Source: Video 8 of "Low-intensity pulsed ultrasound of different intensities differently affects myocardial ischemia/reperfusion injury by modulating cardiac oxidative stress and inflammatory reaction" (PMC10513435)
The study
The authors apply LIPUS at 0.1, 0.5 or 2.5 W/cm2, or sham, to rats and to cultured human pluripotent stem cell-derived cardiomyocytes (hPSC-CMs), with or without ischemia/reperfusion, and measure injury, cell death, oxidative stress and inflammation.

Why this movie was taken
It is one of eight videos, one per culture group. This one is simulated ischemia/reperfusion plus LIPUS at 2.5 W/cm2 (group taken from caption and file order; no group label in the frames). Cells spent 3 h in low-glucose serum-free medium at 1-2% O2, then returned to regular medium and normal oxygen. LIPUS (1.0 MHz, 100 Hz repeat frequency, 20% duty cycle) was given through the culture baseplate for 20 min on days 1, 3 and 5. Single panel, transmitted light microscopy, greyscale, no fluorescent marker. Scale bar 100 µm. Day of filming, frame interval and playback speed are not stated; no clock.

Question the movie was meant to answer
Do the cells pulsate in this condition, and if so how, as a visual indication of viability?

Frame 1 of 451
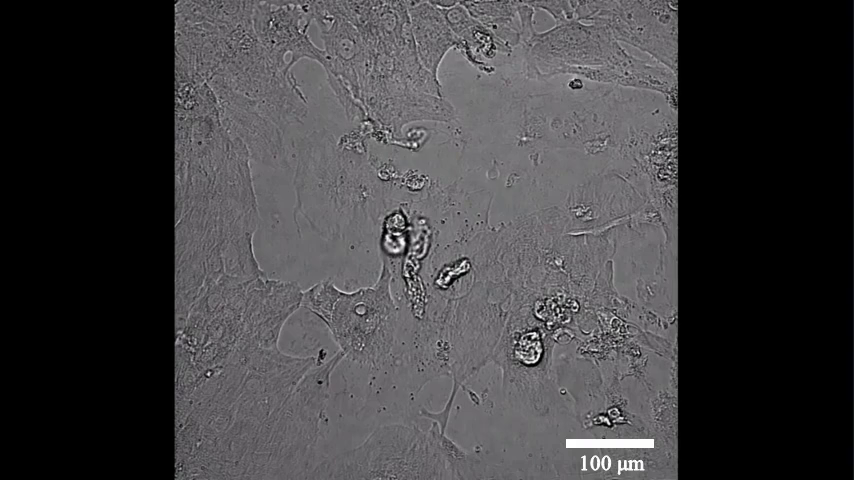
These are cardiomyocytes grown from human pluripotent stem cells, flattened into a thin sheet on the dish. In healthy cultures of this kind, spontaneous depolarisation opens L-type calcium channels, calcium released from the sarcoplasmic reticulum engages the sarcomeres, and gap junctions spread the beat between touching cells. Beating therefore tests membrane excitability, calcium cycling, ATP supply and coupling together. Ischemia drains ATP and loads cells with sodium and calcium; reoxygenation adds an oxidative burst and mitochondrial damage. The movie asks whether contraction persists after that injury plus the strongest ultrasound dose.

The sheet is incomplete. Spread cells with visible nuclei and faint fibrous texture still adhere around broad cell-free gaps, and the concave, arc-shaped margins of those gaps suggest the cells are anchored and under tension. A thin branched process spans one gap, leaving only narrow links there. Rounded, granular, highly refractile bodies and clumps sit on or between the flat cells, probably dying or detached cells and their debris, though some could be compact living myocytes. Cell loss is plausible, but sparse seeding could also leave gaps, and ischemia and ultrasound cannot be separated here. Flat cells could also include non-myocytes. One still cannot show beating; quiescence alone would not prove death.

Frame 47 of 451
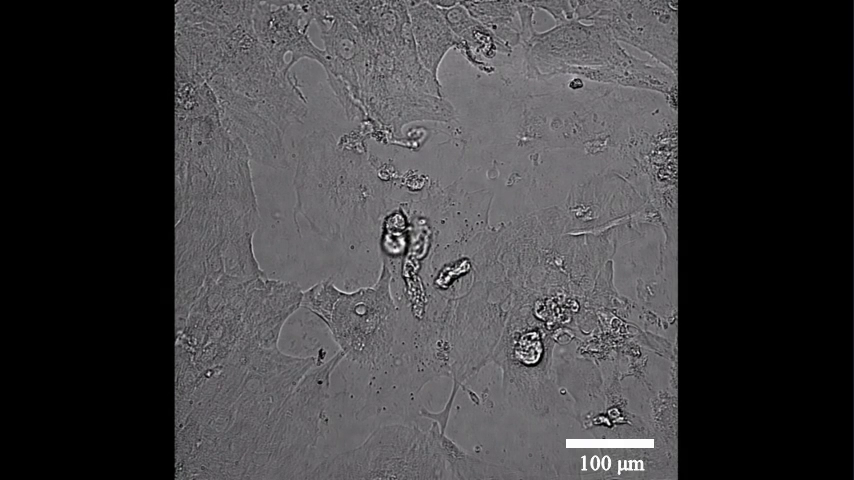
The sheet beats once in this interval, near frame 25, so its myocytes are excitable and still have calcium and ATP to drive their sarcomeres. The flat cells themselves shorten. The fibrous sheet bordering the large gaps and the band above them are drawn by about 1 to 1.5 µm, each toward its own centre. The patch of flat cells beside the granular clump draws in from both sides by 2 to 3 µm over roughly 80 µm, about 3% local shortening. The clump above the large gap is carried nearly 4 µm, while the gaps stay still.

Movement in different directions in different places marks active shortening and not a shift of the dish. All these regions start within the same two or three frames, which favours electrical coupling, probably through gap junctions. Tension is greatest by frame 27, half gone by about frame 31 and released by about frame 33. The sheet then rests to frame 47. Full relaxation argues against rigor or hypercontracture. The motion is small and brief, and some moving flat cells could be non-myocytes carried by their neighbours.

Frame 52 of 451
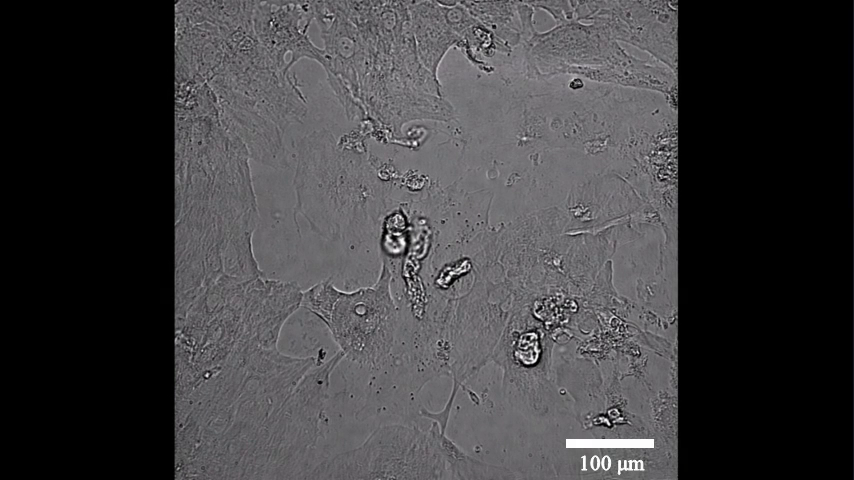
The sheet contracts a second time, so the movement near frame 25 was not an isolated twitch. A small first shift appears at frame 48, and by frame 52 shortening is full. The fibrous sheet by the large gaps and the band above them are displaced by roughly 1.5 µm, as before, and the clump above the large gap is carried with them. The large rounded body narrows by roughly a tenth, and it and the granular clump beside it are pulled about 1.5 µm toward the shortening patch of flat cells.

The contraction therefore involves cells on both sides of the gaps at once, some 350 µm apart. Near-simultaneous onset over that distance fits an electrical impulse spreading through the sheet, though the frames are too coarse to show its direction. The rounded body sits on cells that contract, so it may be an inert passenger or a living myocyte. Its refractility does not settle which. The onset comes about 27 frames after the first, but two beats cannot establish a rhythm.

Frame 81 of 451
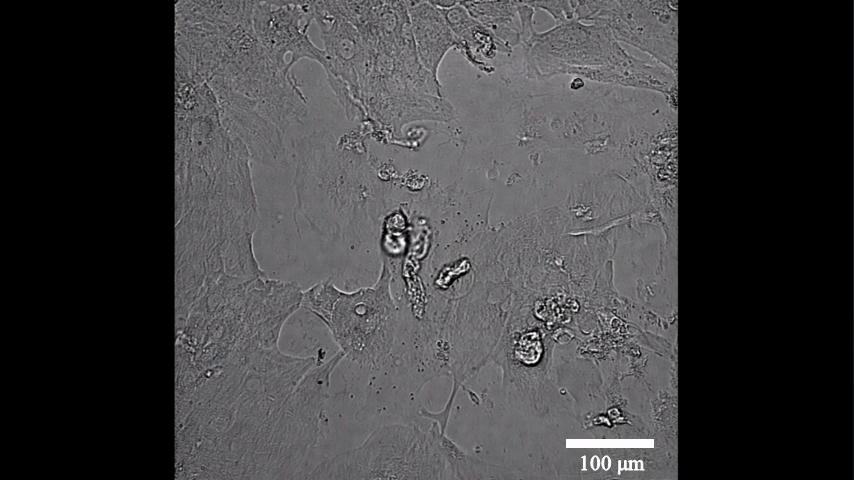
The sheet relaxes and returns to its resting shape, completing a second contraction-relaxation cycle. The flat cells around the gaps are half relaxed by about frame 57 and settled by about frame 62, then stay quiet to frame 81. The rounded body and the granular clump recoil sooner, within two to three frames, and swing slightly past their resting place before settling. Cells under or beside them probably let go earlier, so neighbours still under tension pull these bodies back the other way.

Relaxation is itself informative. In stem cell-derived cardiomyocytes, calcium transients depend on SERCA returning calcium to the sarcoplasmic reticulum (PMC3069979); the sodium-calcium exchanger generally expels some, and ATP releases myosin from actin. The complete return across the sheet suggests that these steps still work well beyond the rounded body. Elastic recoil of the stretched cells and their adhesions probably helps restore the resting shape.

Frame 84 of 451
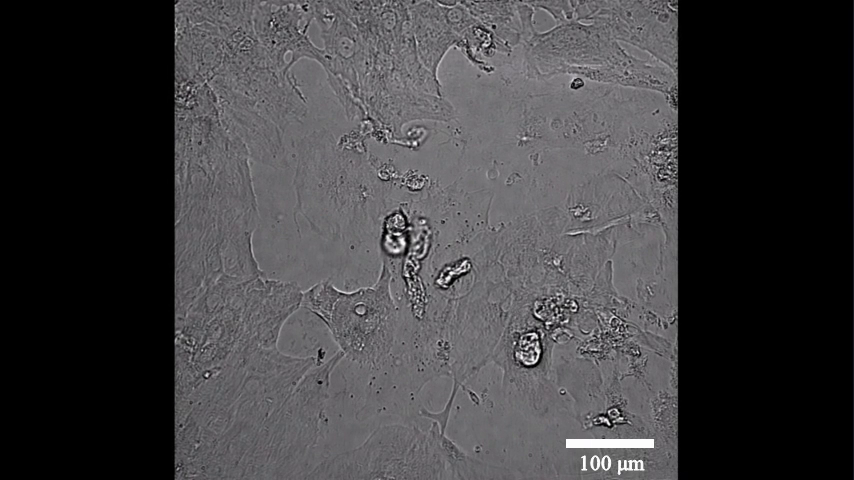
The sheet contracts a third time, so this is repeated beating. Shortening begins at frame 82 and is full by frame 84. The fibrous sheet by the large gaps, the band above them and the flat cells beside the granular clump are displaced by 1 to 1.5 µm, with the same pattern as before. The rounded body narrows and is pulled along with the clump beside it. The fast onset after a longer quiet phase fits a new calcium release engaging the sarcomeres. For that, the previous cycle must have left enough calcium stored, and membrane excitability must have recovered.

This onset comes about 30 frames after the second, and the second came about 27 after the first, so the spacing is already fairly even. The rate per minute is unknown without the frame interval.

The clump above the large gap moves in the same step as cells far from it. Repeated co-timing across the gaps favours a shared impulse over separate active patches, although mechanical pull could add to it.

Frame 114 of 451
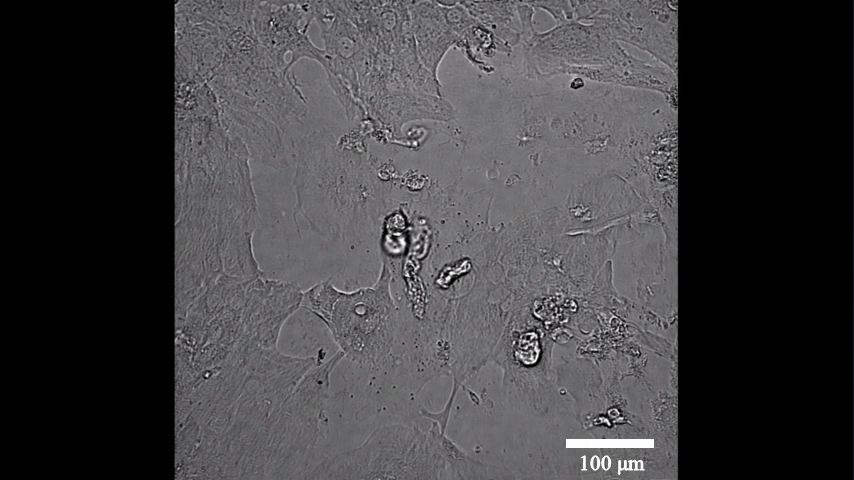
The sheet relaxes and then contracts a fourth time, so the beating looks rhythmic. The flat cells are half relaxed by about frame 88 and back at rest by about frame 93. They rest until about frame 113 and are strongly shortened again by frame 114. The fibrous sheet by the large gaps, the band above them and the patch beside the granular clump all take part, displaced by 1 to 1.5 µm. The rounded body and the clump beside it are pulled by up to about 2 µm.

The four onsets are spaced about 27, 30 and 32 frames apart, which suggests a pacemaker-like drive, either in this field or in linked cells out of view. Onset takes two or three frames and release about ten, which fits rapid calcium release followed by slower calcium removal and elastic recoil. Similar displacement on each beat suggests that calcium stores refill between beats, with no obvious fatigue. How many of the moving flat cells are myocytes and how many are carried along remains open.

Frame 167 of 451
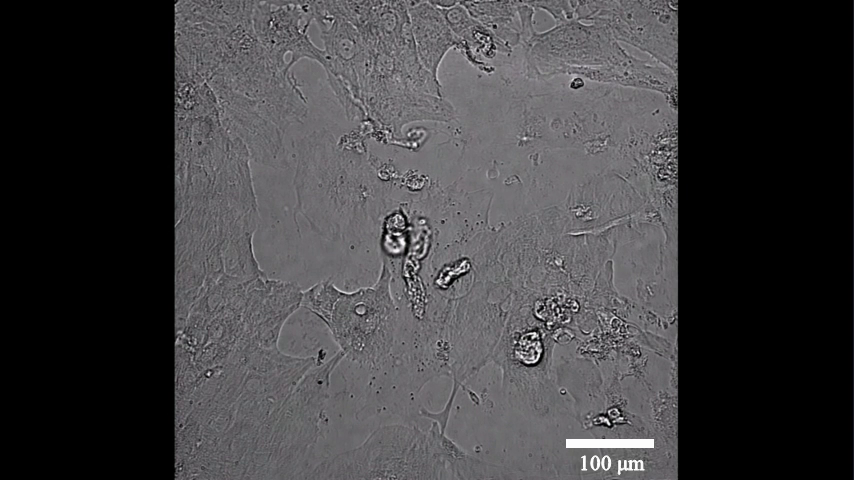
The sheet relaxes, beats a fifth time near frame 144 and relaxes again, so the rhythm continues without a gap. After the fourth beat the flat cells are back at rest by about frame 123. At frame 144 they shorten together once more, by 1 to 1.5 µm in the fibrous sheet and in the band above the gaps, and the clump above the large gap is carried nearly 4 µm. They are half relaxed by about frame 150, settled by about frame 154, and rest to frame 167.

This beat comes 30 frames after the last, as a steady pacemaker would give. The rounded body and the clump beside it move too, but only for two or three frames before springing back, so they are a poor guide to when the sheet beats. The flat cells hold their shortening for longer and report it better.

Relaxation is complete both times, so calcium removal and release of myosin from actin keep pace with this rate. The cells keep their adhesions and spread shape throughout.

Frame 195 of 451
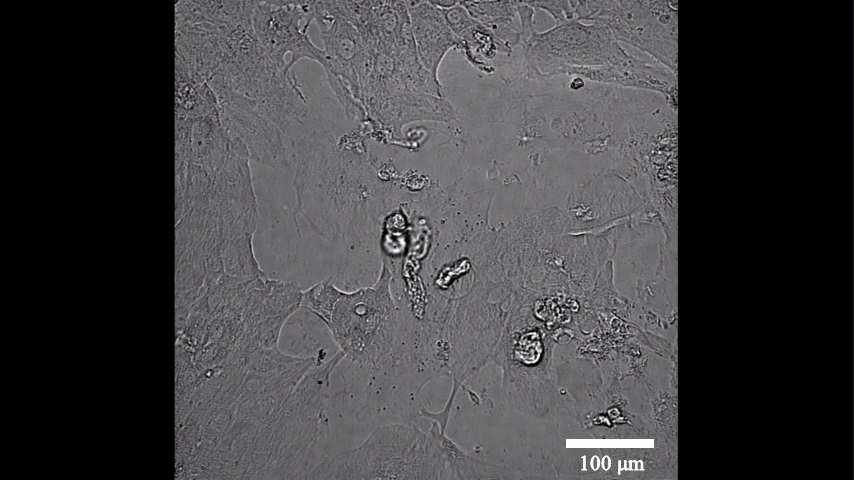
The sheet contracts a sixth time, at frame 168, and relaxes. The fibrous sheet by the large gaps, the band above them and the cells beside the granular clump shorten together by 1.3 to 1.5 µm. The rounded body narrows and is drawn about 1 µm with the clump beside it. The flat cells are half relaxed by about frame 175 and settled by about frame 183, then rest to frame 195.

This beat comes about 24 frames after the last, earlier than the previous 27 to 32. The pacemaker may have fired early, or an impulse may have arisen elsewhere in the sheet. Timing is only good to a few frames because the recording repeats some frames, so part of the difference may not be biological.

The early beat is as large as the others. Stores had therefore refilled, and excitability had recovered, within the shorter interval. The sheet also returns fully to rest, with no sign of rigor or of calcium building up enough to hold the cells shortened.

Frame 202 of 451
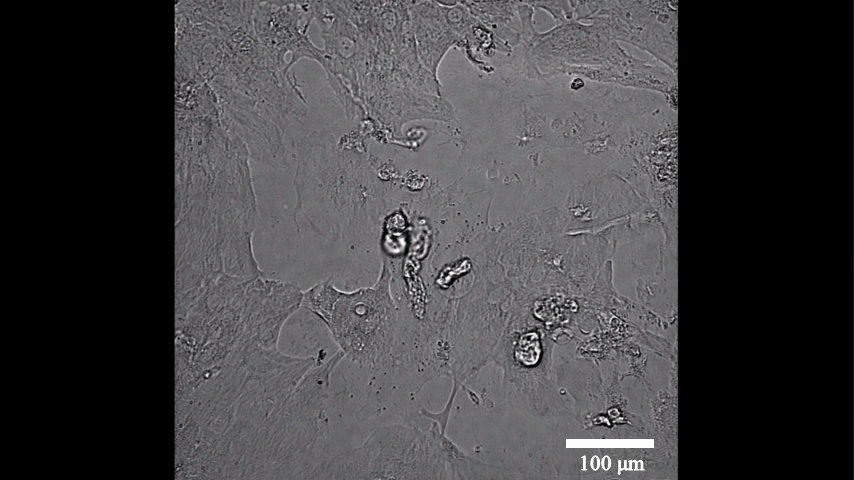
The sheet contracts a seventh time, so excitability, calcium release and sarcomere function carry straight on from beat to beat. The flat cells are at rest at frame 197, begin to shorten at frame 198 and reach full shortening by frame 202. The fibrous sheet by the large gaps and the band above them are displaced by 1.2 to 1.3 µm, the same size and directions as before. The rounded body narrows by roughly a tenth, and the granular clump and thin bright cell edge beside it are pulled toward the shortening patch. The clump above the large gap is carried in step.

This onset comes about 30 frames after the sixth, so the usual spacing returns directly after the early beat. A single early impulse that does not upset the following interval fits a pacemaker with modest beat-to-beat variation, or one reset by that impulse. One example cannot separate these. Relaxation has not clearly begun by frame 202.

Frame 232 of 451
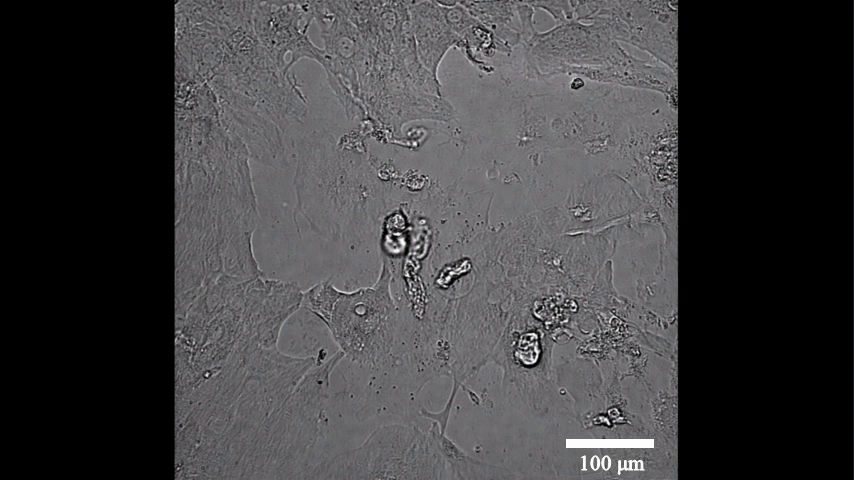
The sheet completes its seventh beat and starts an eighth on time. The flat cells are half relaxed by about frame 207 and settled by about frame 214, then rest until a slight first shift at frame 228. By frame 232 they are fully shortened. The fibrous sheet by the large gaps is displaced by about 1.5 µm and the band above them by about 1.3 µm. The rounded body narrows by roughly a tenth and is pulled more than 1 µm with the clump beside it.

The onset falls about 30 to 32 frames after the last, so the drive to the sheet remains close to regular. Regions on both sides of the gaps again shorten together. The remaining bridges of cells, or cells beyond the field, probably still conduct well enough to link them despite the broken sheet.

The displacement matches earlier beats, so neither calcium release nor ATP supply is visibly failing. The same flat areas move each time, while the thin process and the cells around it barely shift.

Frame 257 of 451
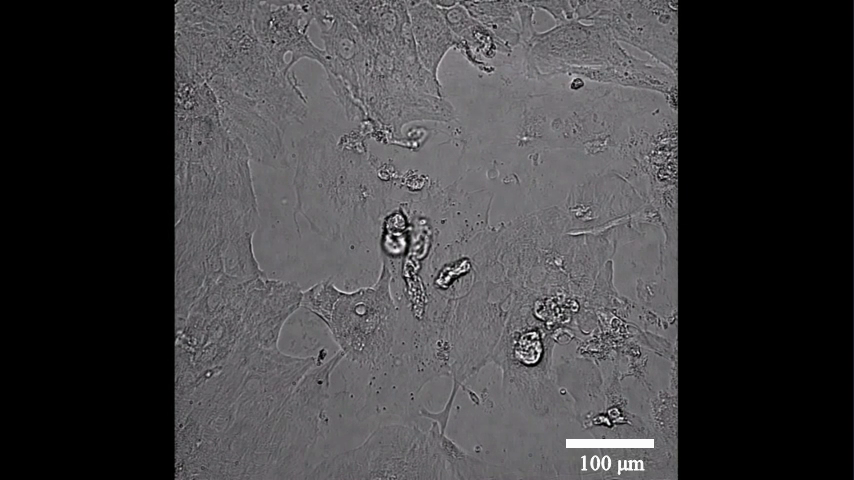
The sheet relaxes from its eighth contraction and rests, so it still clears calcium and releases myosin from actin after each beat. The flat cells are half relaxed by about frame 237 and settled by about frame 243. The rounded body and the granular clump recoil sooner, within three frames, and swing slightly past their resting place. The clump above the large gap stays displaced as long as the flat cells around it, then returns with them.

The difference suggests that tension does not fall at the same rate everywhere. Cells under the rounded body may relax early and be stretched by neighbours still shortened. Different calcium removal, stiffness or attachment could each do this, and motion alone cannot separate them.

At frames 256 and 257 the rounded body, the clump beside it and the fibrous sheet shift by about 0.3 µm in the usual contraction direction. This is probably the first pull of a ninth beat, about 26 to 28 frames after the last.

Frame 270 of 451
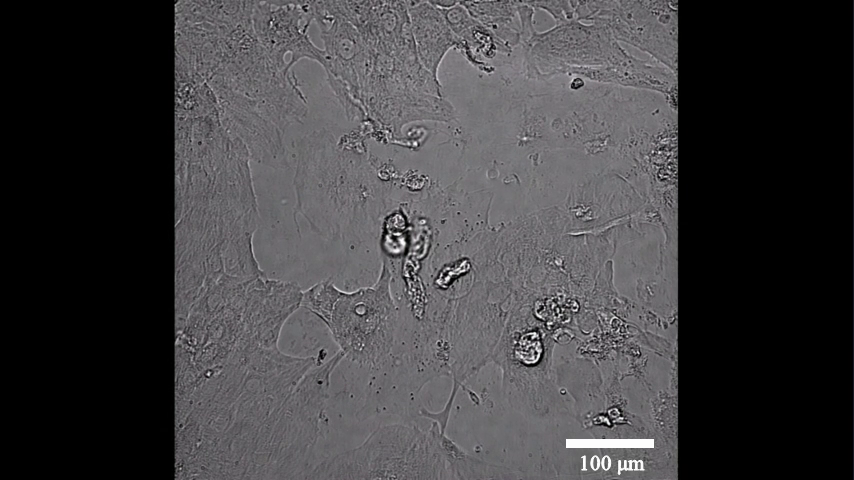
The sheet contracts a ninth time, confirming that the slight pull at frame 256 was the start of a beat. At frame 258 the fibrous sheet by the large gaps is displaced by about 1.2 µm, the band above them by about 0.8 µm, and the clump above the large gap is carried with them. The flat cells are half relaxed by about frame 263 and nearly settled by frame 268.

The rounded body and the granular clump show little of this beat. At frame 258 they already sit slightly past rest in the rebound direction, so their brief pull probably came and went between recorded images. This also explains why the displacement looks smaller than usual: the sheet may be caught just after its peak. A truly weaker contraction cannot be excluded.

The beat comes about 28 frames after the eighth, so the rhythm continues without a missed impulse. Relaxation is again complete, with no sign of rigor.

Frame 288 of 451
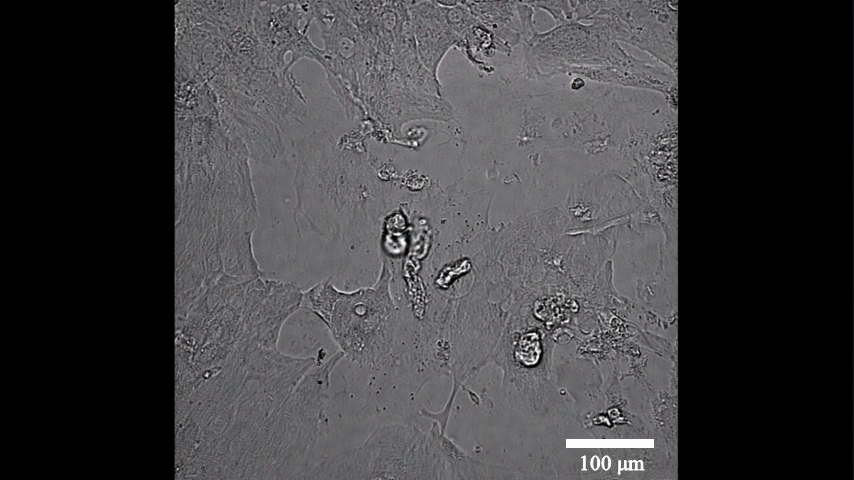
The sheet rests and then contracts a tenth time, at frame 288, 30 frames after the ninth. The flat cells are quiet through frame 287 and shortened in the next frame. The fibrous sheet by the large gaps is displaced by about 1.5 µm and the band above them by about 1 µm. The patch beside the granular clump draws in from both sides by about 2 µm. The clump above the large gap is carried nearly 4 µm. The rounded body narrows slightly.

Displacement is back to its usual size, so the smaller movement at frame 258 does not mark a decline. Excitability, calcium release and sarcomere function persist.

The pattern of directions also repeats. Flat cells converge on several separate centres, one beside the granular clump and others within and beyond the wide sheet around the gaps. Several groups of contractile cells therefore probably shorten on one shared impulse, with the cells between them stretched or carried.

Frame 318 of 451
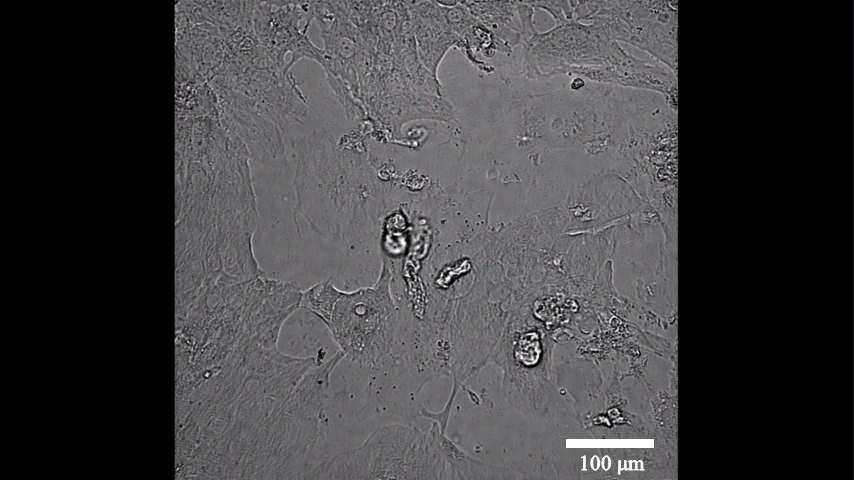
The sheet relaxes from its tenth contraction and starts an eleventh on schedule, so it again cleared calcium, recovered excitability and refilled its stores within one cycle. The flat cells are half relaxed by about frame 295 and settled by about frame 303, then rest through frame 317. At frame 318 they are shortened again. The fibrous sheet by the large gaps is displaced by about 1.3 µm, the band above them by about 1.2 µm, and the thin bright cell edge beside the clump by about 1.4 µm. The rounded body narrows slightly, as at frame 288.

The interval is 30 frames, the same as the last. The sheet spends roughly a third of each cycle shortened or relaxing and the rest quiet. This leaves a clear diastole, and it argues that calcium removal is not limiting the rate.

Size, directions and timing repeat closely from beat to beat, so there is no visible fatigue. Nothing in the motion suggests that impulses fail to reach part of the sheet.

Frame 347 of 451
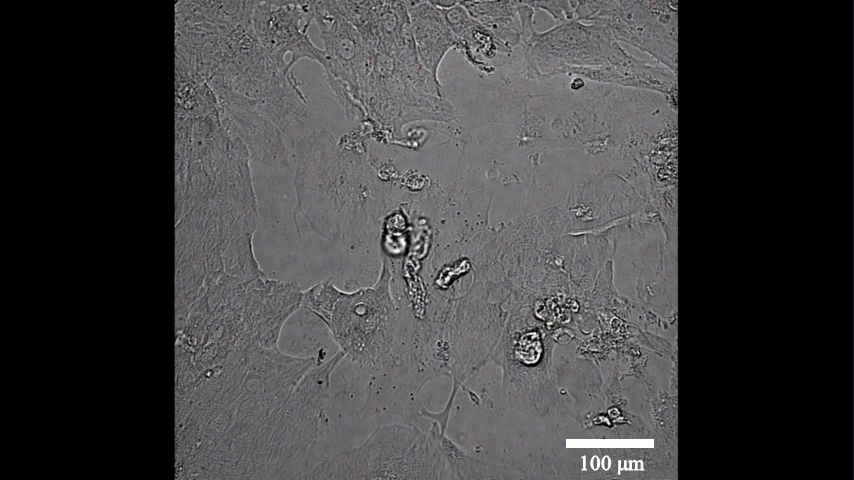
The sheet relaxes from its eleventh contraction and then rests, so calcium removal and myosin release work once more. The flat cells are still strongly shortened to about frame 323, half relaxed by frame 325 and near rest by frame 327. A slow tail ends by about frame 333. The rounded body and the granular clump settle with the patch, and the clump above the large gap returns to its resting shape with the band around it. All then hold to frame 347.

The large early recovery and slow tail would fit rapid calcium uptake and elastic recoil, followed by viscous settling of cells and adhesions. Motion alone cannot separate these.

At the usual spacing the next beat is due near frame 348, so the quiet at frame 347 is ordinary diastole. The fibrous sheet, the band above the gaps and the patch beside the clump have all returned close to their earlier resting positions. The cells are neither creeping into contracture nor losing their adhesions.

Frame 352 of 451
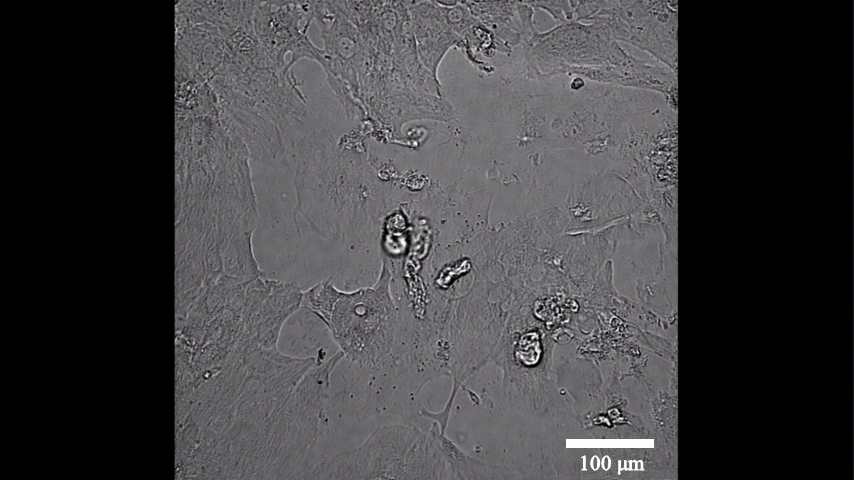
The sheet contracts a twelfth time, exactly 30 frames after the eleventh. The flat cells are at rest at frame 347 and shortened at frame 348, and shortening has barely begun to fall by frame 352. The fibrous sheet by the large gaps is displaced by about 1.6 µm, and the band above them and the thin bright cell edge beside the granular clump by 1.3 to 1.4 µm. The clump above the large gap is carried in step. The rounded body narrows by roughly a tenth and is pulled about 1 µm.

This is among the largest displacements so far, so force is not declining. Calcium release, stores and ATP supply are keeping up with the rate.

Cells on both sides of the gaps again move in the same recorded frame. An impulse that crosses the field within one frame would look like this, so neither its origin nor its path can be read from these images. Mechanical pull alone would probably not shorten separate groups of cells toward different centres.

